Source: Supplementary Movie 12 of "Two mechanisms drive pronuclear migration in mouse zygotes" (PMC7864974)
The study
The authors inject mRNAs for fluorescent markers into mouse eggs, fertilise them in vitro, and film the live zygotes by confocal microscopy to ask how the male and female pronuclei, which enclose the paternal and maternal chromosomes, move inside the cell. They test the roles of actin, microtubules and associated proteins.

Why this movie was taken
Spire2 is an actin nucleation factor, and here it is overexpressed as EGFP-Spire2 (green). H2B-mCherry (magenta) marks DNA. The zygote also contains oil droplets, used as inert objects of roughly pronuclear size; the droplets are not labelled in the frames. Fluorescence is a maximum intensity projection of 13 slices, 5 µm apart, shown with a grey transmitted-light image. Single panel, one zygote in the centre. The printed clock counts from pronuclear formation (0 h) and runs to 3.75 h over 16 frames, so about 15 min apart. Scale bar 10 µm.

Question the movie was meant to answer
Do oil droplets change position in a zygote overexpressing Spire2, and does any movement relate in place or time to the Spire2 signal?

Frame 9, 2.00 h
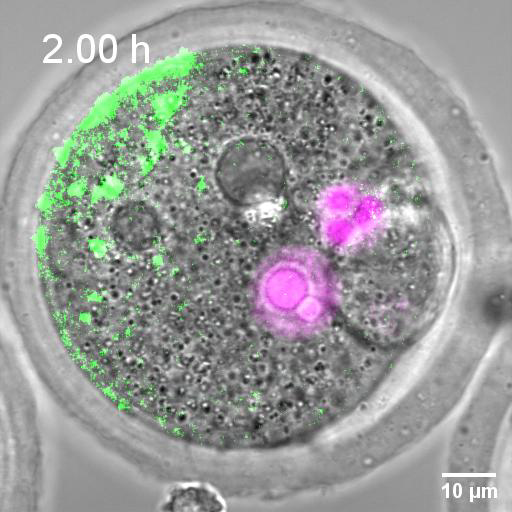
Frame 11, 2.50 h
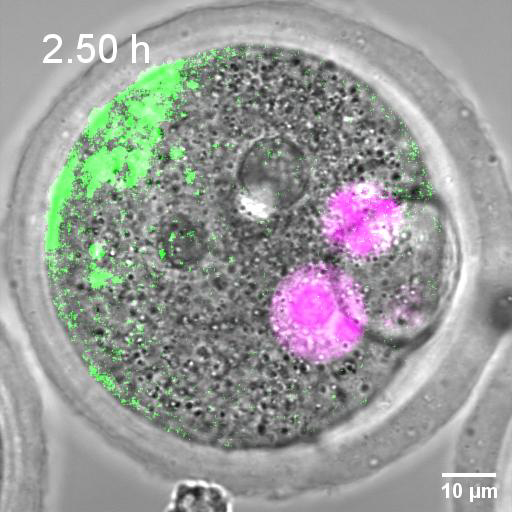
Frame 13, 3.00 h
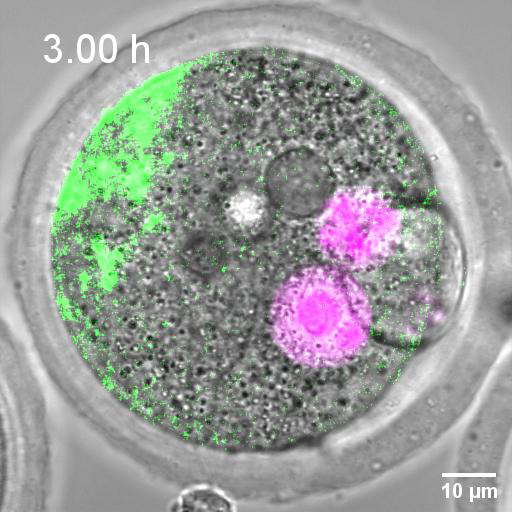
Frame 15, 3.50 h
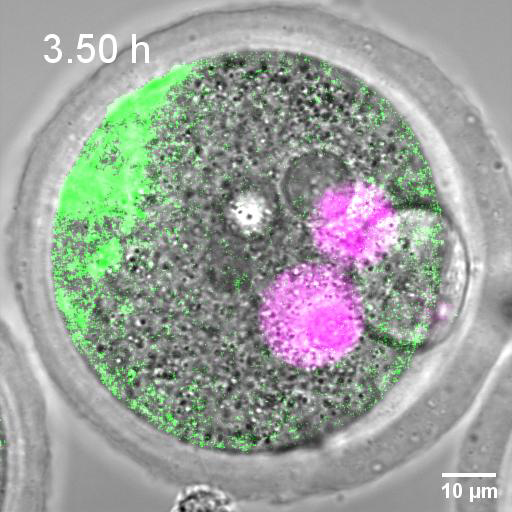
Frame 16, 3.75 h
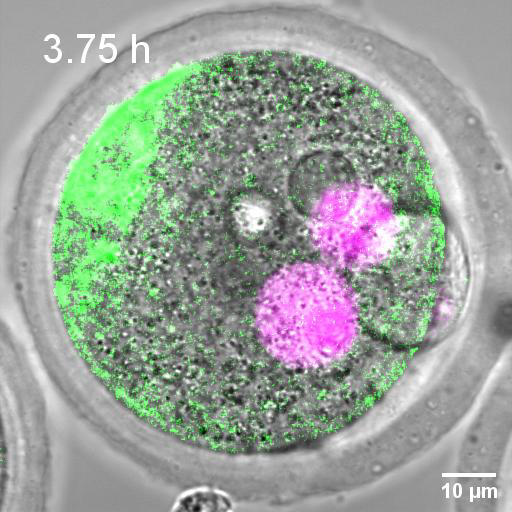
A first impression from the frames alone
The 'mass beneath the cortex' may be a thin cortical cap seen side-on in projection. Seen: from about 2.75 h the dense Spire2 region is a circular segment, bounded outside by the cell outline and inside by a fairly straight, chord-like edge. It fills in without advancing inward. Established geometry: a thin cap on a sphere, viewed from the side in a maximum projection, gives exactly such a filled segment. Inference: the notes read it as cytoplasmic, but it could be a cortical or membrane sheet. That changes the mechanism: a cortical cap could drive cortical flow or pushing from the surface, while a thick cytoplasmic body would be a vesicle or aggregate compartment that could also exclude the droplets physically.

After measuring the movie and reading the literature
Deep Spire2 mass is probably a surface patch
In one fertilised mouse egg, a thick-looking wedge of the actin-nucleating protein Spire2 is more likely a patch at the cell surface seen side-on in a flattened image stack, as the authors call such patches, but the depth test that would prove it cannot be run on this movie.

The deciding test cannot be run: the single slices of this zygote are not available, and all three high-overexpression movies I examined are maximum projections. What follows is a judgement on one cell.

Spire2 starts actin filaments. When it is strongly overexpressed in a fertilised mouse egg, a dense green region builds up on the side where two oil droplets began. Is it a thick body in the cytoplasm, or a sheet at the surface that only looks thick?

The shape is as described, with a correction to timing. It begins as a rim 4-6 µm deep along the cell outline (frames 4-8). Separate patches then appear deeper in the picture and merge. From frame 9 to 16 the largest dense area grows from 190 to 563 µm² with no inward trend in depth (12-19 µm). The inner edge is straight in frames 14-16, from 3.25 h, and still stepped in frames 12-13.

The first reader's geometry is sound: in simulation a surface shell 6 µm thick, viewed side-on, gives the same filled, straight-edged segment as a solid body. For that reason shape cannot decide. A very thin shell should show arcs or a dim interior, and a tilted one a curved edge; neither is seen, so the surface reading requires a patch of a few micrometres facing sideways. In frames 9-14 the patch is also deeper than a cap of its width.

Two substitute tests did not help. The arc test failed in its own control. The cytoplasm under the green looks smoother, as a thick body excluding granules might make it, but a clipped overlay and colour compression reproduce part of this, not clearly all.

Other data lean towards the surface. Both other overexpressing zygotes have patches hugging the outline (2 of 2), but neither has the straight-edged wedge (0 of 2). Movie 10 stays a strip; Movie 11 thickens to a ragged lens of about 11 µm, which leaves room for real depth. In the paper's single planes the related enrichment is a thin band, and Fig. 4c shows it looking deeper in projection than in section. Those cells show the enrichment behind a pronucleus, so extending this to a pronucleus-free patch is inference.

The authors already call these structures 'Spire2 surface patches' and place the enrichment 'at the cortex'. The finding corrects the notes, not the paper. I put a surface patch at about 70% and a thick mass at 25%. Whether the region pushes droplets or excludes them is untested.

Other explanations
1. Thick subcortical mass (vesicle or aggregate compartment, or Spire2-rich actin), about 0.25. For: patches deep in the projection before filling (frames 6-10); ragged lens in 1 of 2 other zygotes (Movie 11); a solid segment projects to the same shape and without rings; coarse texture of the transmitted image at 3-8 µm depth falls from about 14 to 9. Against: it stays bounded by the outline, single sections of the related enrichment are thin, and the authors call it a surface patch. The texture loss is inconclusive rather than rejected: in the solid green area luma SD (6-11) matches a strong clipped overlay on unchanged cytoplasm (7-9), but over the whole patch the luma (17-19) matches a weaker overlay (15-19), and the coarse red texture (12-15) lies mostly below every synthetic (14-20). Some granule loss is therefore not excluded.
2. Mixed: cortical cap plus vesicles or patches just beneath. It shades into both readings; the paper's model draws a shallow Rab11a cap with Spire/Formin-2 and dense actin below. It is not given a separate probability.
3. Display alone turning a dim cap into an apparent body, about 0.05 as sole cause. The clipped green surely contributes but cannot make the outline or the chord edge.

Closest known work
PMC7864974 (source; opened, selected passages and figures) is the nearest: same cells, construct and experiment, and it already places the patches at the surface or cortex. What is left over is only a caution that projected depth here is not thickness; no new biology.
PMC3128265 (opened, selected passages): Spire1 and Spire2 colocalise with Formin-2 at the oocyte surface, in the cytoplasm and in the furrow. Same protein; differs in being oocytes, with no large patch or droplet in the passages read.
PMC7054987 (opened, selected passages): oil droplets in prophase I oocytes are centred by a cell-wide gradient of actin-vesicle activity. Same inert-object test; no local Spire2 patch.
Searches in checks returned no paper on the thickness of Spire2 overexpression patches.

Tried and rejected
Nested-ring test for a thin shell sampled every 5 µm: below the 95% null in the patch (8 of 8 frames), in the same-cell control sector (8 of 8) and in Movie 11's background (2 of 2), so it has no working positive control. Granule-texture test in the transmitted image: fine SD at 3-8 µm depth falls from 26.5 (frame 4) to 16.5 (frame 16) while the control sector rises; chroma subsampling and unknown overlay strength make it undecidable. My first report called this explained as an artefact; that was too strong. Movie 10 widths were first computed with a misread scale bar; rescaled to 53 px per 10 µm, the maximum is 9.1 µm (a check threshold) or 7.4 µm (a check threshold), falling to about 1-4 µm late. The Movie 8 width reflects a colour-table threshold and is not used.

